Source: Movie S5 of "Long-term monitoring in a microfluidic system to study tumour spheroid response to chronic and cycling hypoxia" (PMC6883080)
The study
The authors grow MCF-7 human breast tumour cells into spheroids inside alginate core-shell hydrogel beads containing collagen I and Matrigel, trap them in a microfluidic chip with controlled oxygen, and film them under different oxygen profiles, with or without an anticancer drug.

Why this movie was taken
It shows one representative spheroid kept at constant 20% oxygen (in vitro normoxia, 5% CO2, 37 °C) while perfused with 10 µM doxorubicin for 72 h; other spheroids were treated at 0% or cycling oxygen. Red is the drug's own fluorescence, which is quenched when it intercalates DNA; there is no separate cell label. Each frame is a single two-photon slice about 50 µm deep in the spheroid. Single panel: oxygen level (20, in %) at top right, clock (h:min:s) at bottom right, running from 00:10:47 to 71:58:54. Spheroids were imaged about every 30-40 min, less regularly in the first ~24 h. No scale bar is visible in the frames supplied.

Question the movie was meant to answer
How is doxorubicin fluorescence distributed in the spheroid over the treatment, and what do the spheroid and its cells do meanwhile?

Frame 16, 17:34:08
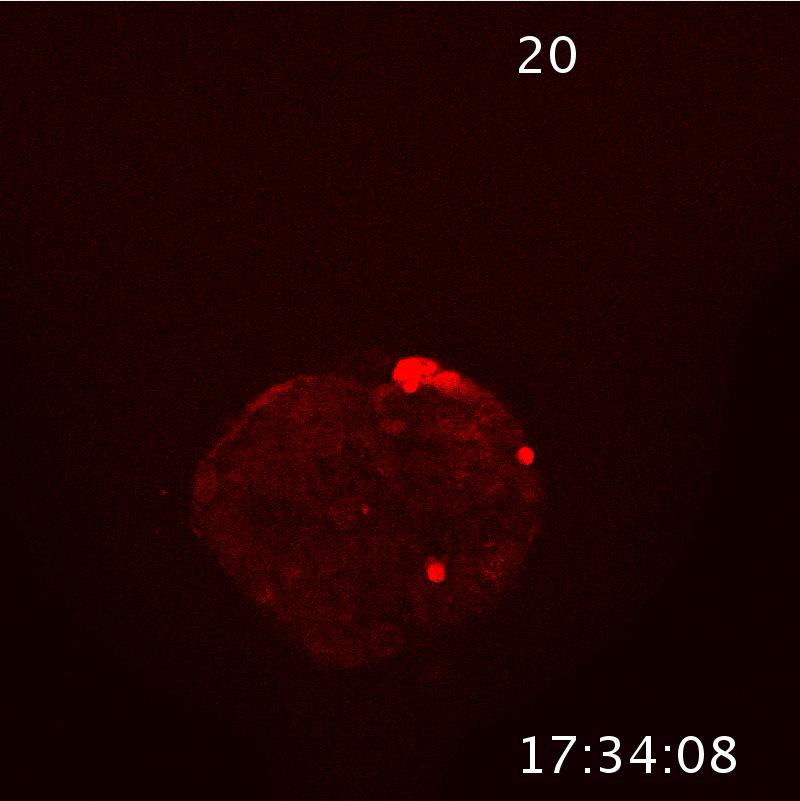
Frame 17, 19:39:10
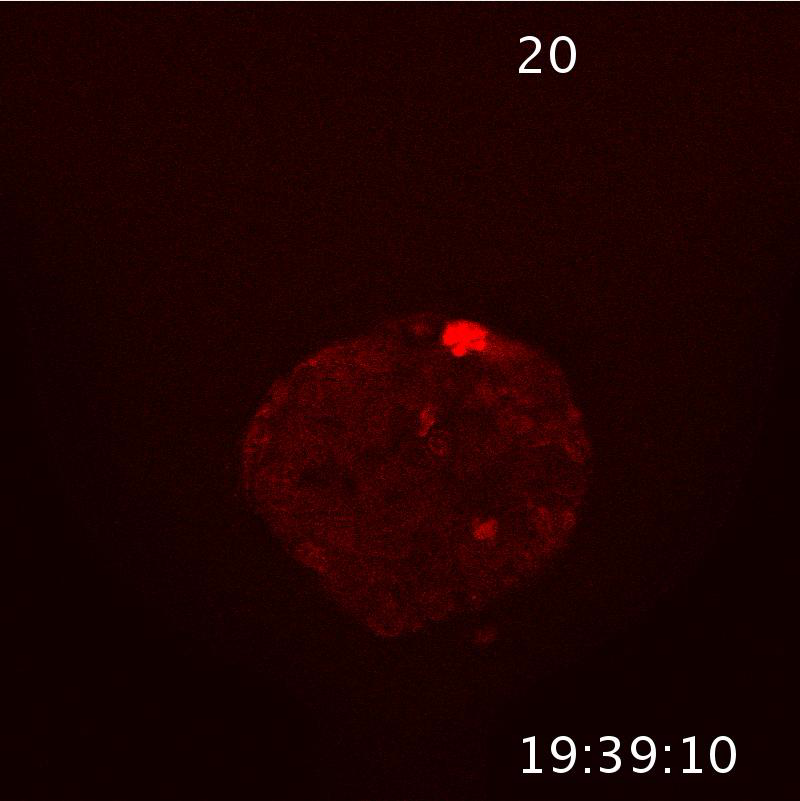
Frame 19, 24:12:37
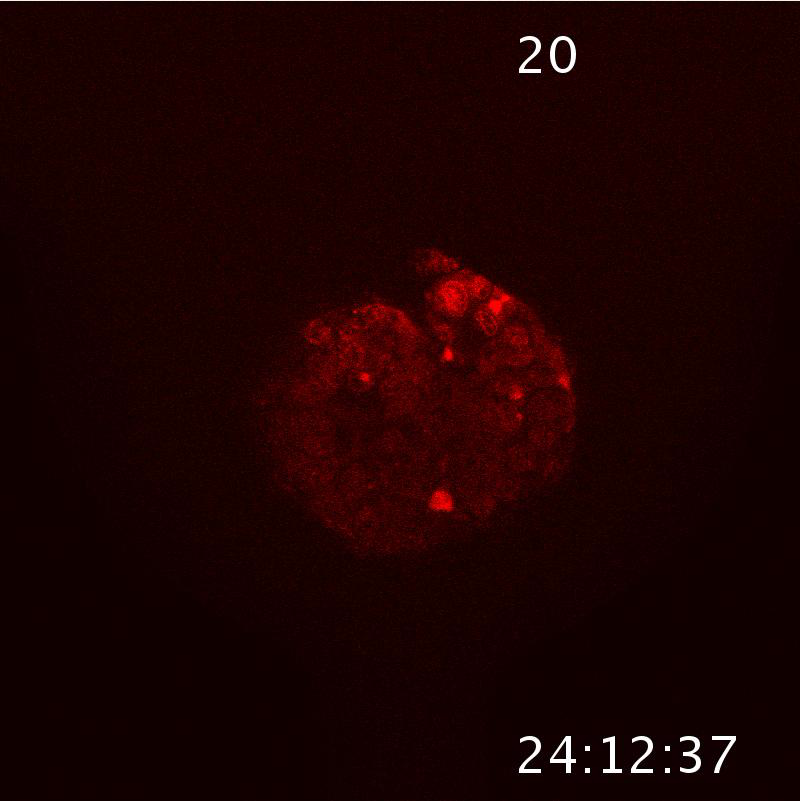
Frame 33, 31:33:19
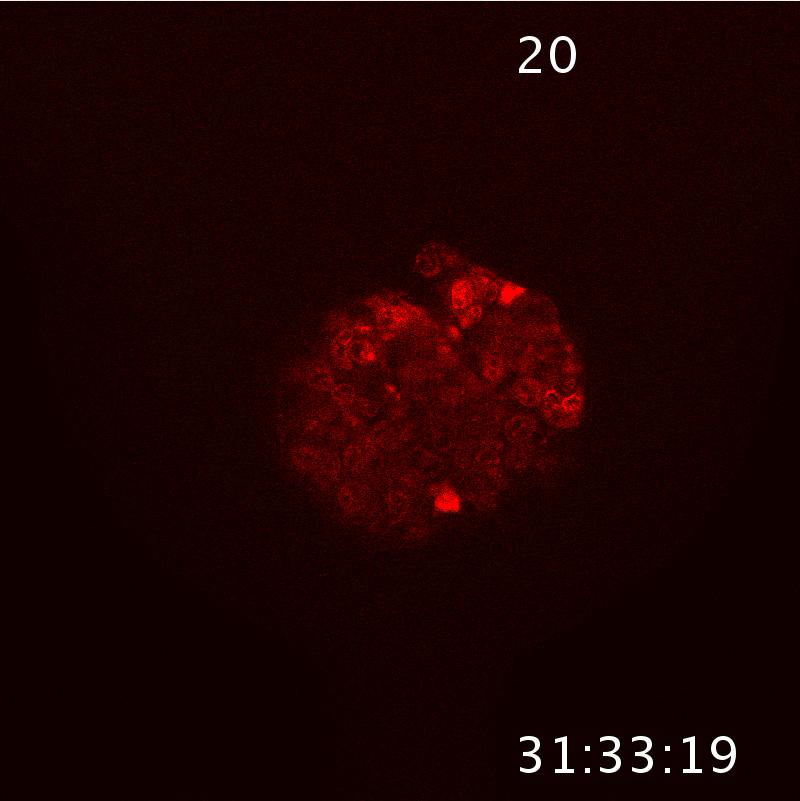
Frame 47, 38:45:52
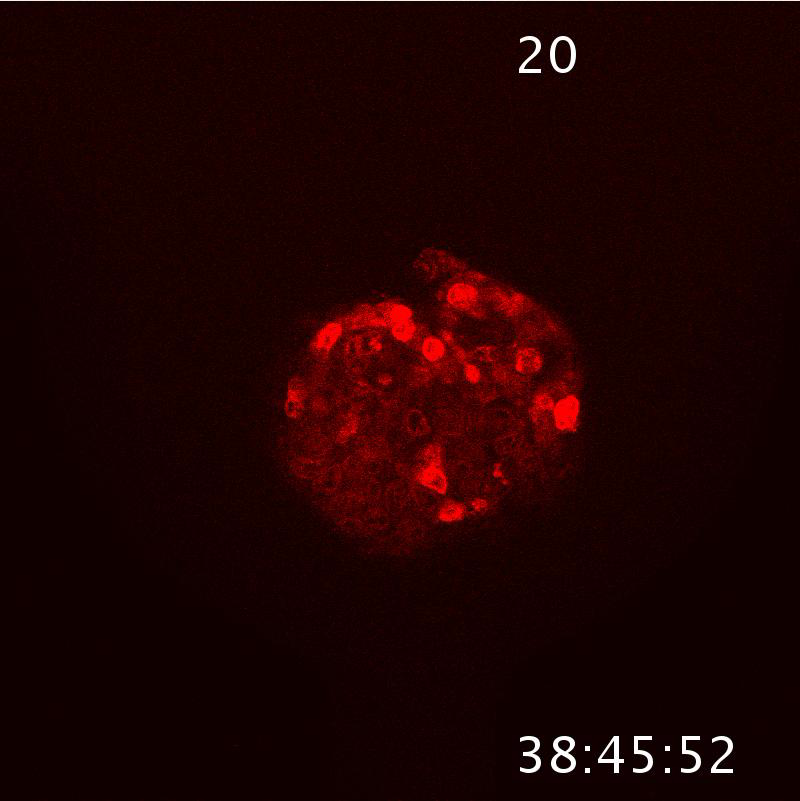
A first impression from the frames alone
Delayed second phase of doxorubicin signal while outside drug signal falls. Frames: the tissue is weakly and evenly loaded by about 10 h and stays nearly flat to about 20 h. It then rises from roughly 26 h through 65 h, cell by cell, while the gel becomes dimmer. Established: DNA-bound doxorubicin is quenched, and efflux, lysosomal trapping and membrane integrity all affect how much is visible. Inference: simple diffusion towards equilibrium would not pause and then restart against a falling external signal. A late change in the cells (saturated DNA sites, chromatin damage, lost efflux, leaky membranes or drug released from lysosomes) probably exposes or retains more fluorescent drug. The fluorescence rise may therefore report cell damage more than drug arrival.

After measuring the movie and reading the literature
Drug glow keeps rising; its "pause" is doubtful
In one tumour ball, doxorubicin glow rises unevenly for about 68 hours; the apparent pause joins different image slices, and the dimming outside is the same in all three movies, so a delayed change in the cells is neither shown nor ruled out.

What cannot be tested comes first. There is no viability dye, lifetime, extracted drug or reference dye, and each movie is a single slice. The claim that the late signal reports cell damage is therefore untested.

What is seen: doxorubicin signal rises in 3 of 3 movies. In S5 the section mean goes from 41 at 11 h to 105 at 68 h, and the spread between bright and dim places widens in all three. In S5, 206 of 269 image blocks brighten at scattered times between 24 and 72 h, with no overall inward order, although the 13 deepest start late. Blocks are not cells, so cell-by-cell brightening is supported by the image strips but not counted.

The pause is not robust. In S5 the flat stretch joins different views: image match between neighbouring frames is 0.83-0.90 within frames 10-16 but drops to 0.43, 0.65 and 0.26 at breaks. Inside unbroken runs the raw slope is the same before and after, 0.74±0.20 and 0.80±0.07 per hour. S4 also has no raw pause. S3 does, 0.25±0.44 then 1.83±0.26, under cycling oxygen. Counting against me, dividing by gel signal makes the slope steepen in 3 of 3 movies. That could be true acceleration, or a gel loss not shared equally by tissue.

The gel does dim, by 22-25% across the same break and to about 55% by 72 h, with overlapping curves in three movies. Noise falls with brightness, as for fewer photons. Shared optics or focus is the simplest reading; shared drug loss is possible. It is not safe to treat it as a falling drug supply to this spheroid.

So the argument that uptake paused and restarted against a falling supply is weakened, not refuted. Continued slow uptake and binding can explain the mean rise (inference); damage, lost efflux or unmasked drug may add to the brightest places.

The paper already plots the curve. Fig. 4f averages z-stacks of 4-6 spheroids per condition and shows a rise, a flat stretch at about 20-27 h and a second rise in all three conditions, so the rise is not a one-slice effect. The flat stretch coincides with the shared gel drop and may be instrumental, which needs the raw stacks. The passages read do not discuss this shape. Figs S3 and S4 add only size and segmentation. The nearest outside work shows that the dye's signal depends on cell state and that binding drives continued uptake. What remains new is only a caution about Fig. 4f; as biology the interest is low.

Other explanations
1. Real second phase from late cell change (first reader), 0.2 as dominant cause. For: steepening after gel division in 3 of 3; scattered onsets in S5; some blocks fill within a few hours. Against: raw pause in unbroken runs in only 1 of 3; no marker of damage.
2. Continued uptake into strongly binding tissue, slowed by inward diffusion, about 0.45 for most of the mean rise. For: gradual; S4 and S3 keep deep tissue dimmer than the 25-50 px band (60 against 105; 78 against 115); the deepest S5 blocks start late; tissue below equilibrium can rise while supply falls. Against: no overall inward order of onset in S5 (rho -0.08); depth measured in-plane only.
3. Bright cells moving or drifting into the slice, about 0.1 as main cause. For: reported migration; y-drift tracks area and median in S5. Against: the paper's z-stack average also rises.
4. Gain or display change producing the rise, under 0.03: gel falls while tissue rises in 3 of 3.
5. Gel fall as real loss of drug rather than light or focus, about 0.3. For: also allowed by the noise test; common drug stock likely but not stated. Against: similar 22-25% drop in three devices across the same break with shifted fields. Not separable here.

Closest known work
PMC6883080 (source, opened): nearest; plots the rise, flat stretch and second rise. Left as new: only the caution that slice breaks and a shared gel decline coincide with the flat stretch.
PMC3445590 (opened, passages): doxorubicin FLIM in HeLa; nuclear lifetime falls in the first 2 h as apoptosis begins; photon flux about 20-fold higher at 150 than 10 min; says intensity alone is hard to quantify. Same: signal depends on cell state. Differs: monolayer, hours.
PMC3645747 (opened, passages): MCF-7 monolayers, 2 µM, 2 and 24 h; higher intensity after cholesterol depletion. Same cells; no spheroid or 72 h course.
PMC5516013 (opened, passages): uptake in four triple-negative lines fitted with extracellular, free and bound compartments, irreversible binding. Ordinary account of continued rise; no late phase.
PMC2394330 (opened, passages): MCF-7 spheroid uptake of other dyes; cites doxorubicin held in outer layers by binding.

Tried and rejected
First segmentation script failed, rewritten. Gel patch A was contaminated in S3 and S4; patch C used. My earlier claim that the whole pause was an artefact was narrowed after testing unbroken runs: true for raw S5, not for S3, and not after gel division. My earlier reading of the flat 10th percentile as unresponsive cells was dropped, because the dim rim contributes. Linear fits of gel-normalised S4 (R2 0.97) hide a slope change, so they are not used as evidence for no pause. Detector-gain loss and offset drift were not supported by noise scaling. A simple inward front was not seen in S5 onset times, but deep tissue is dimmer in S3 and S4. Single cells were not tracked. Searches for late brightening of dying cells found no direct match; weak evidence of absence.

